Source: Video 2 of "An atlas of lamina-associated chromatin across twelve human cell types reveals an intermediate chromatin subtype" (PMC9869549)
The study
The authors differentiate human embryonic stem cells into eleven other cell types from all three germ layers and map where the genome associates with LAMIN B1 at the nuclear periphery, using ChIP-seq and DNA FISH.

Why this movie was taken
It is one of two movies used to check the cardiac differentiation. The cells are cardiac cultures; the paper's cardiac myocytes are derived from H9 human embryonic stem cells, differentiated as embryoid bodies for about 30 days and then dissociated. The age of this culture and how it differs from the one in Video 1 are not stated. No treatment is mentioned. It is a single panel recorded from an AMG microscope screen: transmitted light, greyscale, 40x objective, with no fluorescent marker. The menu bars, light slider and intensity readouts at top and bottom belong to the software. There are 263 frames; the frame interval and scale are not given.

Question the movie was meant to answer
What do the cells in this differentiated culture do over the recording, do any of them move or change shape, and if so where and with what timing?

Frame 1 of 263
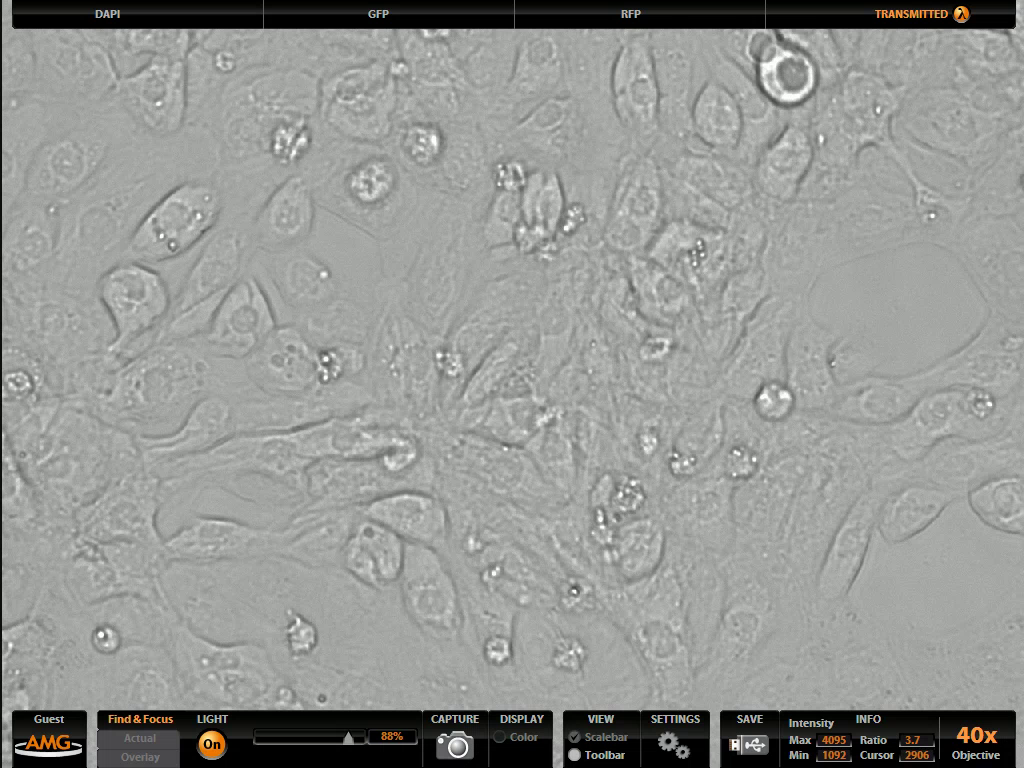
These cells are a replated cardiac culture, probably grown from human embryonic stem cells through embryoid bodies and then dissociated, so cardiomyocytes are likely to share the dish with non-muscle cells. In a working cardiomyocyte, each action potential opens L-type calcium channels, calcium release from the sarcoplasmic reticulum amplifies the signal, and sarcomeres shorten until calcium is pumped away. Stem-cell-derived cardiomyocytes are immature and often pace themselves; gap junctions can spread the beat to neighbours. The movie tests whether any cells here contract by themselves, and whether they do so together.

At the start, the cells have attached and formed a loose, incomplete monolayer. Most are flat, polygonal or spindle-shaped, with visible nuclei and nucleoli, and they touch in the crowded centre while leaving bare substrate elsewhere. Several elongated cells lie side by side, an arrangement that suits either muscle or stromal cells. Without a marker, and with no striations resolved, shape cannot identify the myocytes. Small, granular, refractile bodies scattered over the layer are probably dying cells or remnants, perhaps left from dissociation. One strongly refractile round body with a smaller vesicle attached appears poorly spread, and may be a dead or loosely held cell. A single frame cannot show beating, so contraction remains an open question.

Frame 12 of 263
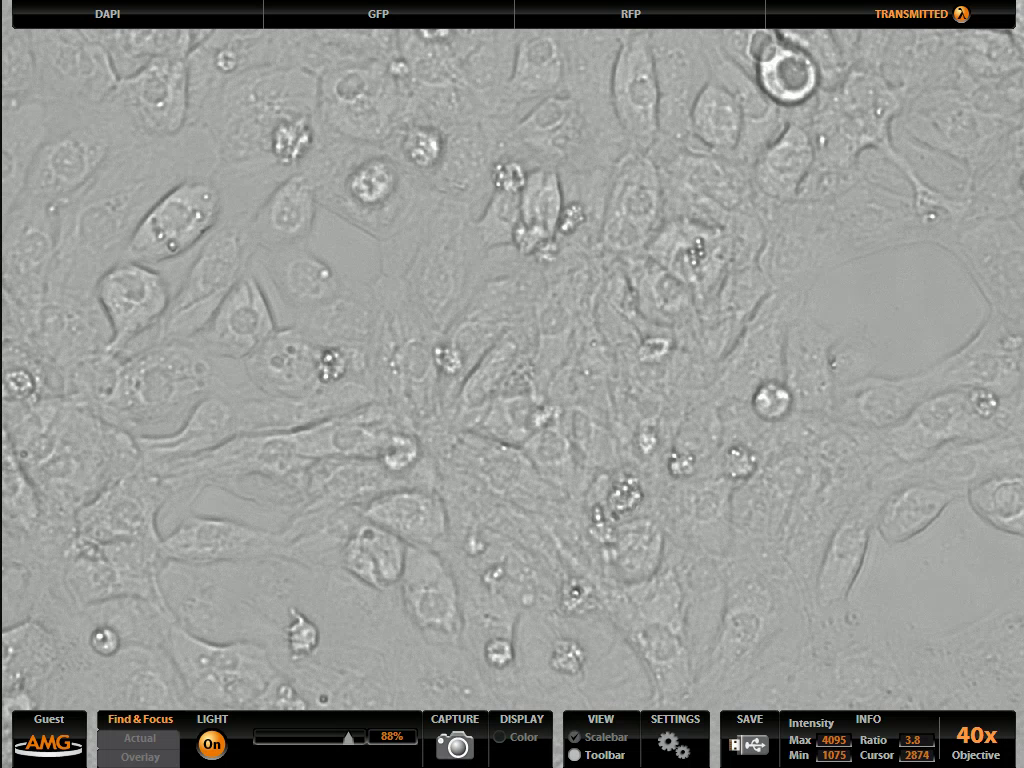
The connected cells are probably relaxing from a contraction that was already under way when recording began. Most of the change since frame 1 comes in the first three or four frames: granular bodies at the two ends of the cell band bordering the large bare gap move apart, one on the opposite flank of the centre moves inward, and the refractile round body swings briefly one way and settles back. The layer then only creeps, ever more slowly, to frame 12. Shifts in opposing directions fit a connected sheet recoiling better than the whole dish drifting.

A quick change that slows to near stillness suits muscle relaxation: as calcium is cleared, cross-bridges detach and stretched attachments restore cell length. A contraction that is then held would look similar, so a repeat is still needed to prove beating. If myocytes are pulling, stromal cells joined to them would be carried along, so displacement alone does not show which cells generate force. No cell crawls, divides or detaches.

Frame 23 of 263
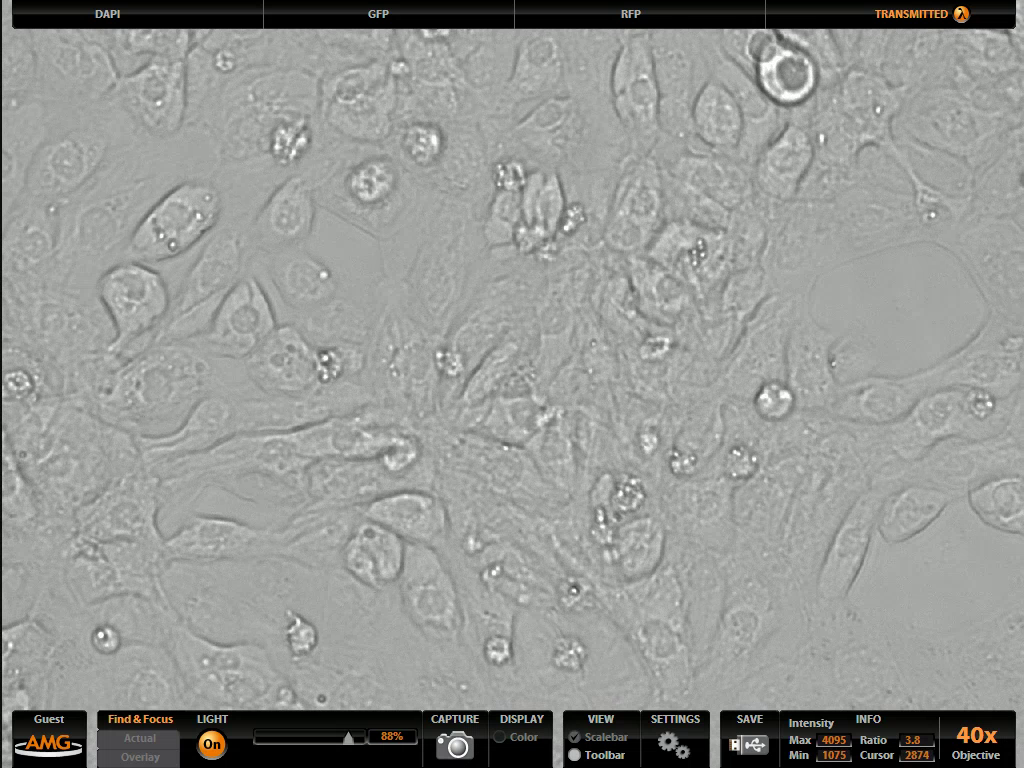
Cells in the crowded part of the layer have contracted abruptly after a pause. They lie almost still to frame 18, shift at frames 19 to 20, and much of the sheet is still strained at frame 23. Beside the refractile round body, rounded cell outlines that were faint at frame 12 are now distinct, and several central cells show firmer edges. A cell that shortens at constant volume must thicken, which would strengthen edges in transmitted light, though a slight focus change could contribute.

Granular bodies on either side of the centre have moved outward, while those beyond the large bare gap moved inward, so the band of cells along the gap's lower margin is nearly 3% shorter and the gap's outline is pulled in. Opposing shifts favour strain within a connected sheet over stage drift. The refractile body moves away from the gap at onset and is already swinging back by frame 23, while the gap cells are still pulled, so the sheet does not move in step.

This strain resembles frame 1 and reverses the settling that followed it, but a full contraction and release has yet to be seen. No cell migrates, divides or detaches.

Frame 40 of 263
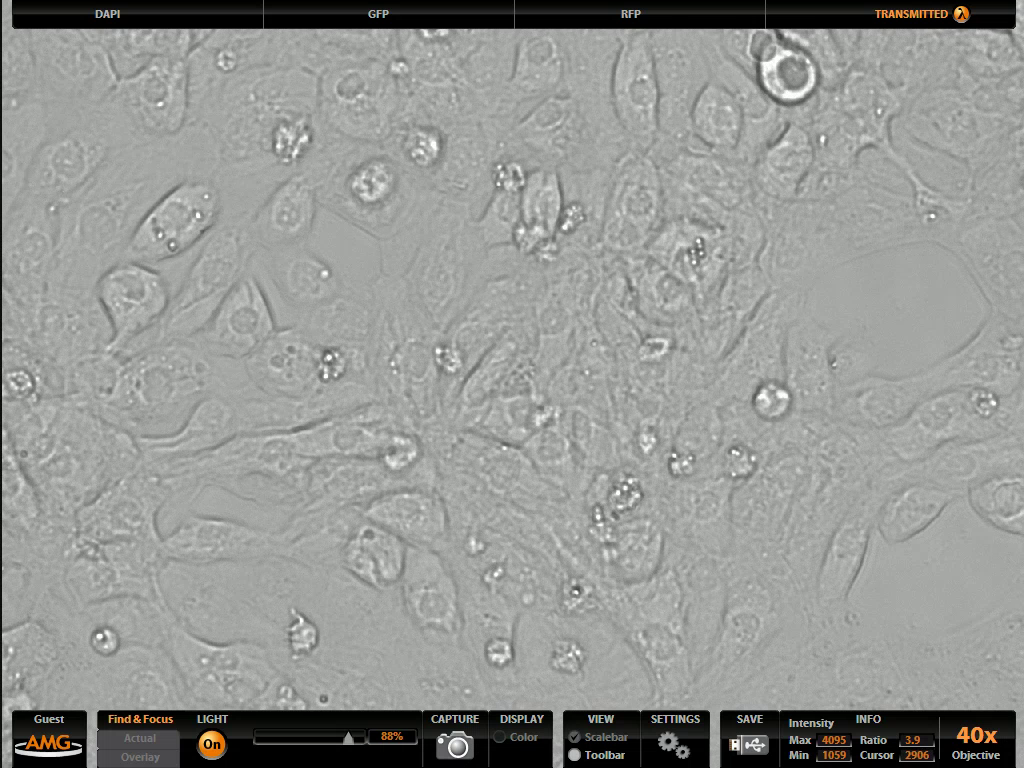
The connected cells have reversed the strain seen at frame 23, completing the return stroke that beating requires. Granular bodies on either side of the crowded centre have moved back inward, those beyond the large bare gap have moved outward, and the gap has widened again. The rounded outlines beside the refractile body have faded, and a crowded cell carrying a granule cluster shows its nucleus more clearly.

Most of this change comes at about frames 24 to 27, and the cells then stay nearly still through frame 40. The flank away from the gap lets go first, by frame 24, while cells along the gap hold until frames 26 to 27; the refractile body swings past its resting place toward the gap before settling. Regions may therefore relax at different times, or be released in turn by their neighbours.

A fast shift followed by a pause suits a muscle twitch better than crawling, and opposing movements make a focus change an incomplete explanation. The still layer now resembles frame 12, so this is probably rest, although two pauses do not prove which position is rest. If these are myocytes, the pause would be the interval between action potentials. A repeat at similar timing would establish rhythm.

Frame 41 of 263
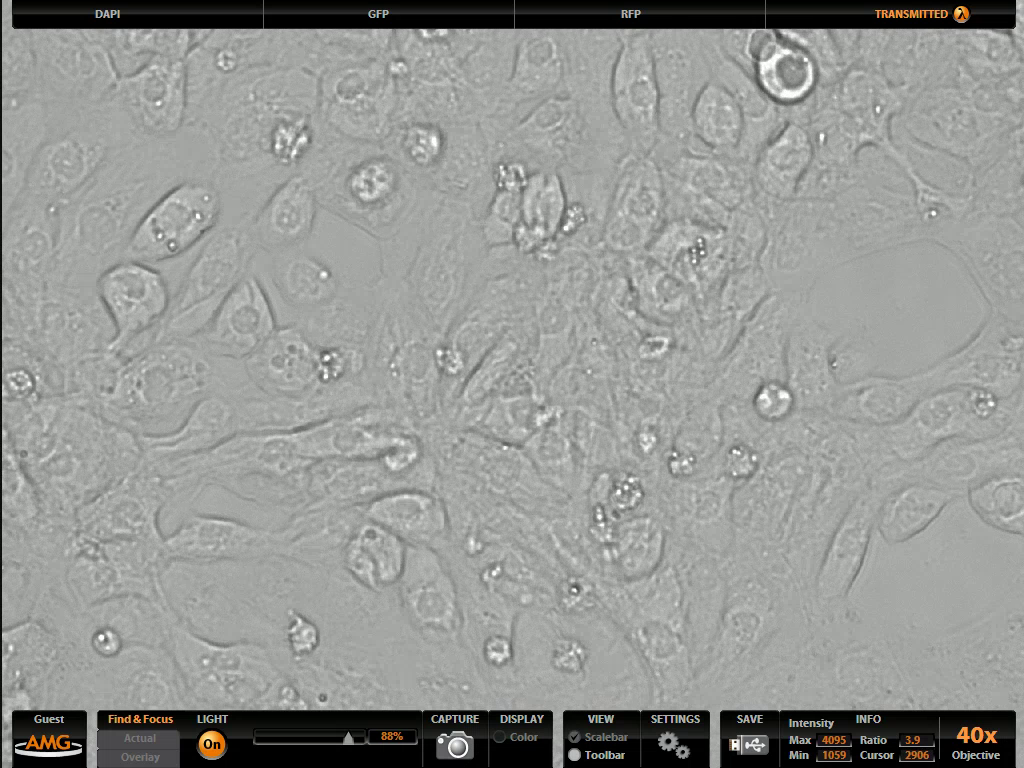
Cells in the crowded layer have pulled again after a near-still pause, so the strain seen at frame 23 is now repeating, as beating requires. Within this single frame step, the rounded cell below the refractile body regains its outline, and so does the small cell beside the upright cell flanked by granular bodies. Granules on neighbouring cells shift in opposing directions, some left and some right, and the refractile body itself moves slightly. This again fits deformation of a connected sheet better than stage drift.

The speed helps with the resting position left open at frame 40. This change takes one frame, whereas the earlier reversal took about three. Cardiomyocytes usually shorten faster than they relax, because calcium release is abrupt and its removal slower, so frame 40 was probably rest and this is probably a new contraction. Refocusing or uneven recording could sharpen some edges, but would not readily explain opposing shifts. A regular rhythm is not yet shown, and the force-generating cells remain unidentified.

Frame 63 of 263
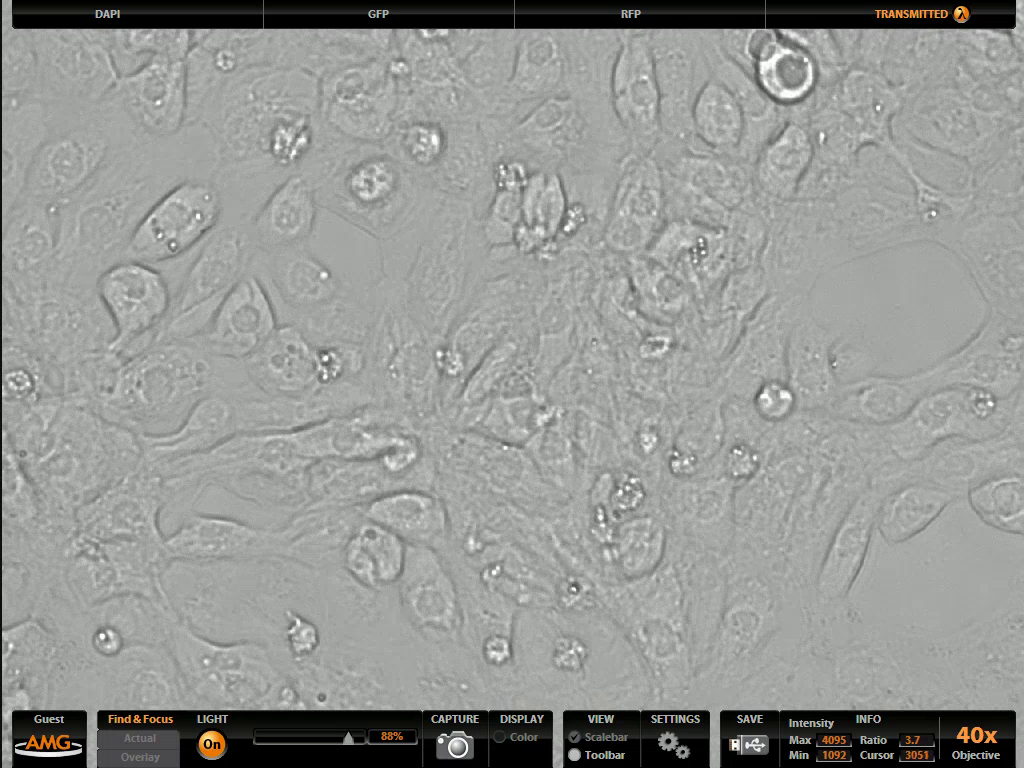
The layer has probably completed another relaxation and started a further contraction, which moves the evidence from a single repeat toward rhythmic beating. After frame 41, the small cell beside the upright, granule-flanked cell loses its rounded outline as the central cells settle back. By frame 52 they are nearly still and stay so through frame 59. By frame 63 that outline has returned, the nucleated cell under the granule cluster has shifted and sharpened, and the cell below the refractile body has changed shape.

Similar strained states at frames 23, 41 and 63 suggest roughly 20 frames per cycle, though sparse sampling leaves the timing approximate. If myocytes drive this, the quiet phase fits diastole, with cytosolic calcium low until pacemaking or a signal from a coupled neighbour triggers the next action potential. Frame 63 does not match frame 41 exactly, so it may catch another phase of contraction. No cell visibly migrates, divides or detaches.

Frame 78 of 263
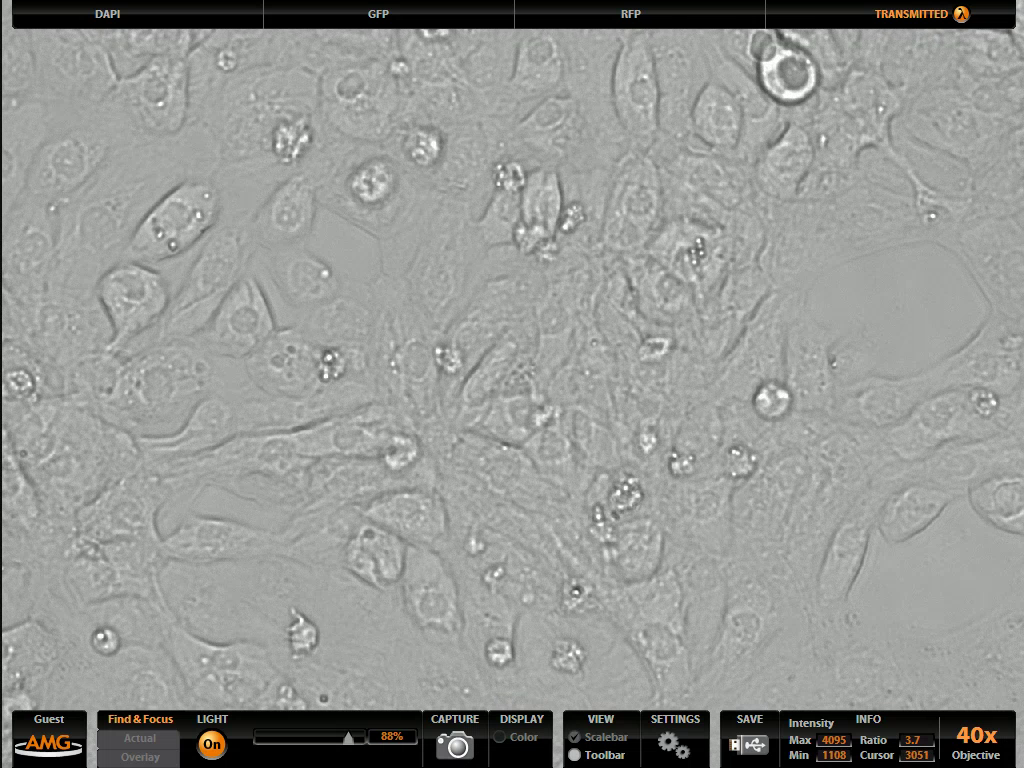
The beating cells have relaxed and returned to rest, closing the cycle that frame 63 left open. Strain persists to frame 67, drops at frames 68 to 69 and is mostly gone by frame 71; the layer is then nearly still to frame 78. The positions are so exactly constant at frames 64 to 67 that a stalled screen image probably exaggerates the hold. The small cell beside the upright one loses its rounded outline, the nucleus under the granule cluster is clear again, and the large gap widens slightly. The earlier release at about frames 24 to 27 falls roughly two 22-frame cycles before this one, which supports spontaneous rhythm.

If these are myocytes, SERCA pumps and sodium–calcium exchange are probably clearing calcium, letting cross-bridges detach while adhesions and stretched neighbours restore cell length. Granules on both sides of the centre move inward on relaxation, so contraction had spread it sideways. Flanking cells may therefore pull on it, or central cells may shorten along another axis and bulge. The flank away from the gap again recovers first, by frame 68, while the far side of the gap is still pulled in, so the sheet shares a rhythm but does not release as one.

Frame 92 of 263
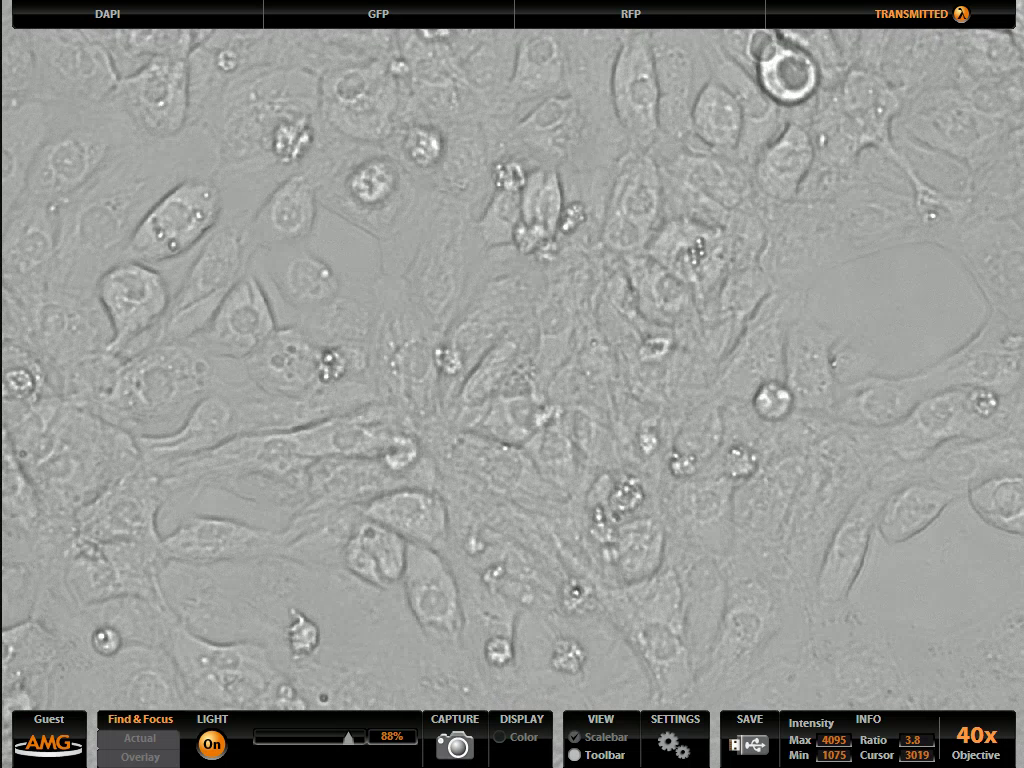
The layer has fired another contraction and is already letting go of it, which makes spontaneous rhythmic beating by at least some cells the best reading. The central cells stay at rest through frame 85, change shape abruptly at frame 86 and remain strained to frame 91; by frame 92 most of the displacement has gone. At onset the refractile body moves away from the large gap, and by frame 91 it has swung past its resting place in the other direction. The gap cells are still fully pulled then, whereas the opposite flank has nearly recovered, so different parts of the sheet peak and release at different times.

Contractions starting at frames 41, 61 and 86 give cycles of about 20 and 25 frames. A quick onset followed by several frames of strain suits a myocyte whose action potential keeps calcium entering for a while after the first shortening; calcium itself is not seen here. A recurring beat favours an intrinsic pacemaker, probably in one or a few coupled myocytes, over occasional stromal tugging. The order of release may reflect when each region's muscle relaxes or how passive neighbours recoil; no conducted wave can be traced at this sampling.

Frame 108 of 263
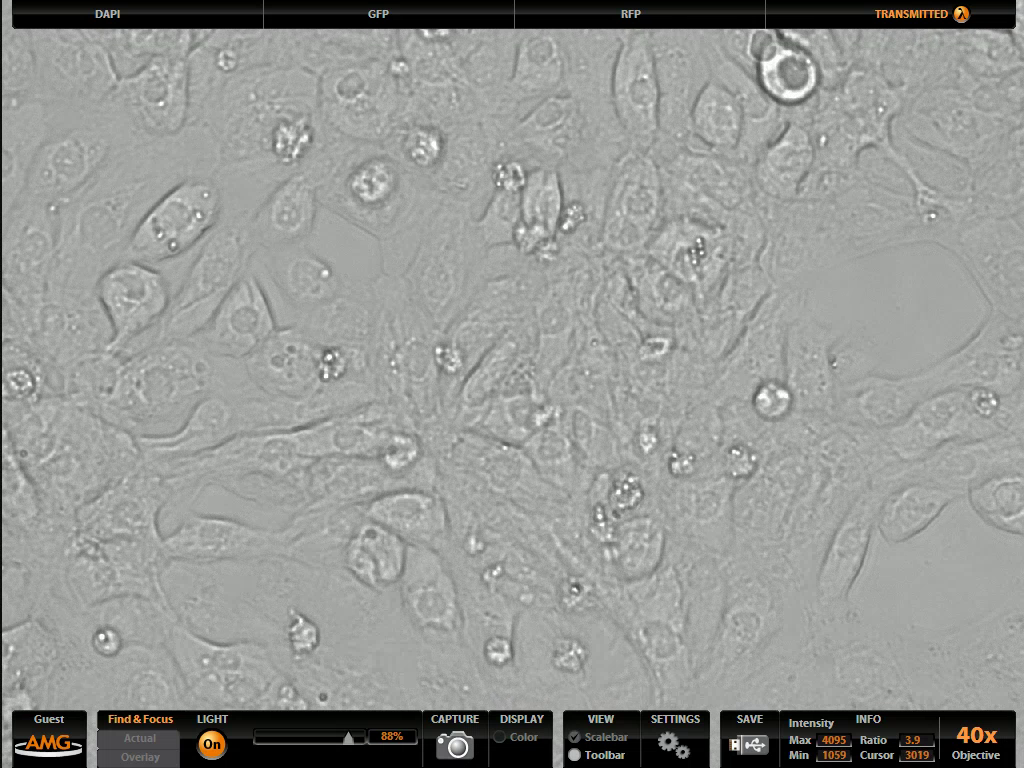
The cultured cells have completed the relaxation under way at frame 92, rested, and are probably just starting the next contraction. Most remaining strain drains by about frame 94, and the central layer is nearly still to frame 107. By frame 108 cells and granules below the centre have shifted slightly and their outlines are firmer, while those nearer the refractile body have not yet moved. The changes are still small, and a partly refreshed screen image could explain why only some cells have moved. A start here falls about 22 frames after the last onset.

Such spacing suggests that a pacemaking cell depolarizes slowly during the pause, reaches threshold and fires again. In stem-cell-derived myocytes, this drive is attributed to the funny current and calcium cycling, and is only inferred here. Nearby granules return to almost the same positions, so strain is largely elastic: attachments hold, and cells neither migrate nor detach. Bodies at the far side of the large gap creep outward throughout the pause, so part of the recoil is slow. Which cells generate force, and whether neighbours are electrically coupled or passively pulled, remains unresolved.

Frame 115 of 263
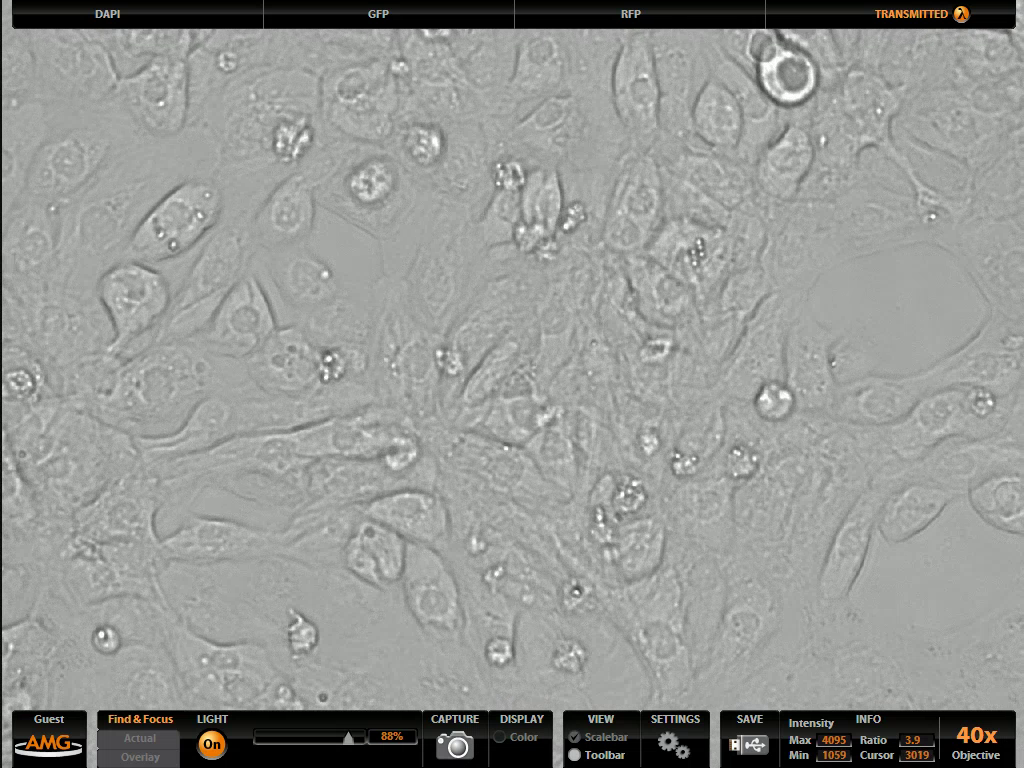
The cultured cells have entered another full contraction, building on the slight shifts at frame 108. Cells across the centre have moved by frame 109, the strain deepens through frames 111 to 113, and the small cell beside the upright, granule-flanked one and those below the refractile body gain firmer outlines. Along the large gap, cells on the central side shift toward the bare area while granules on its far side move inward, so the sheet is again deforming rather than drifting. By frame 115 the flank away from the gap has already recovered, but the gap cells are still pulled in.

The latest interval is about 23 frames, after about 20 and 25, so the rhythm shows modest variation without a trend. The stepwise build-up, with identical positions in successive frames, is probably the screen image refreshing unevenly, so the number of frames it occupies is a poor measure of contraction speed. If a myocyte sets the pace, small differences in how fast it depolarizes to threshold could also vary the interval.

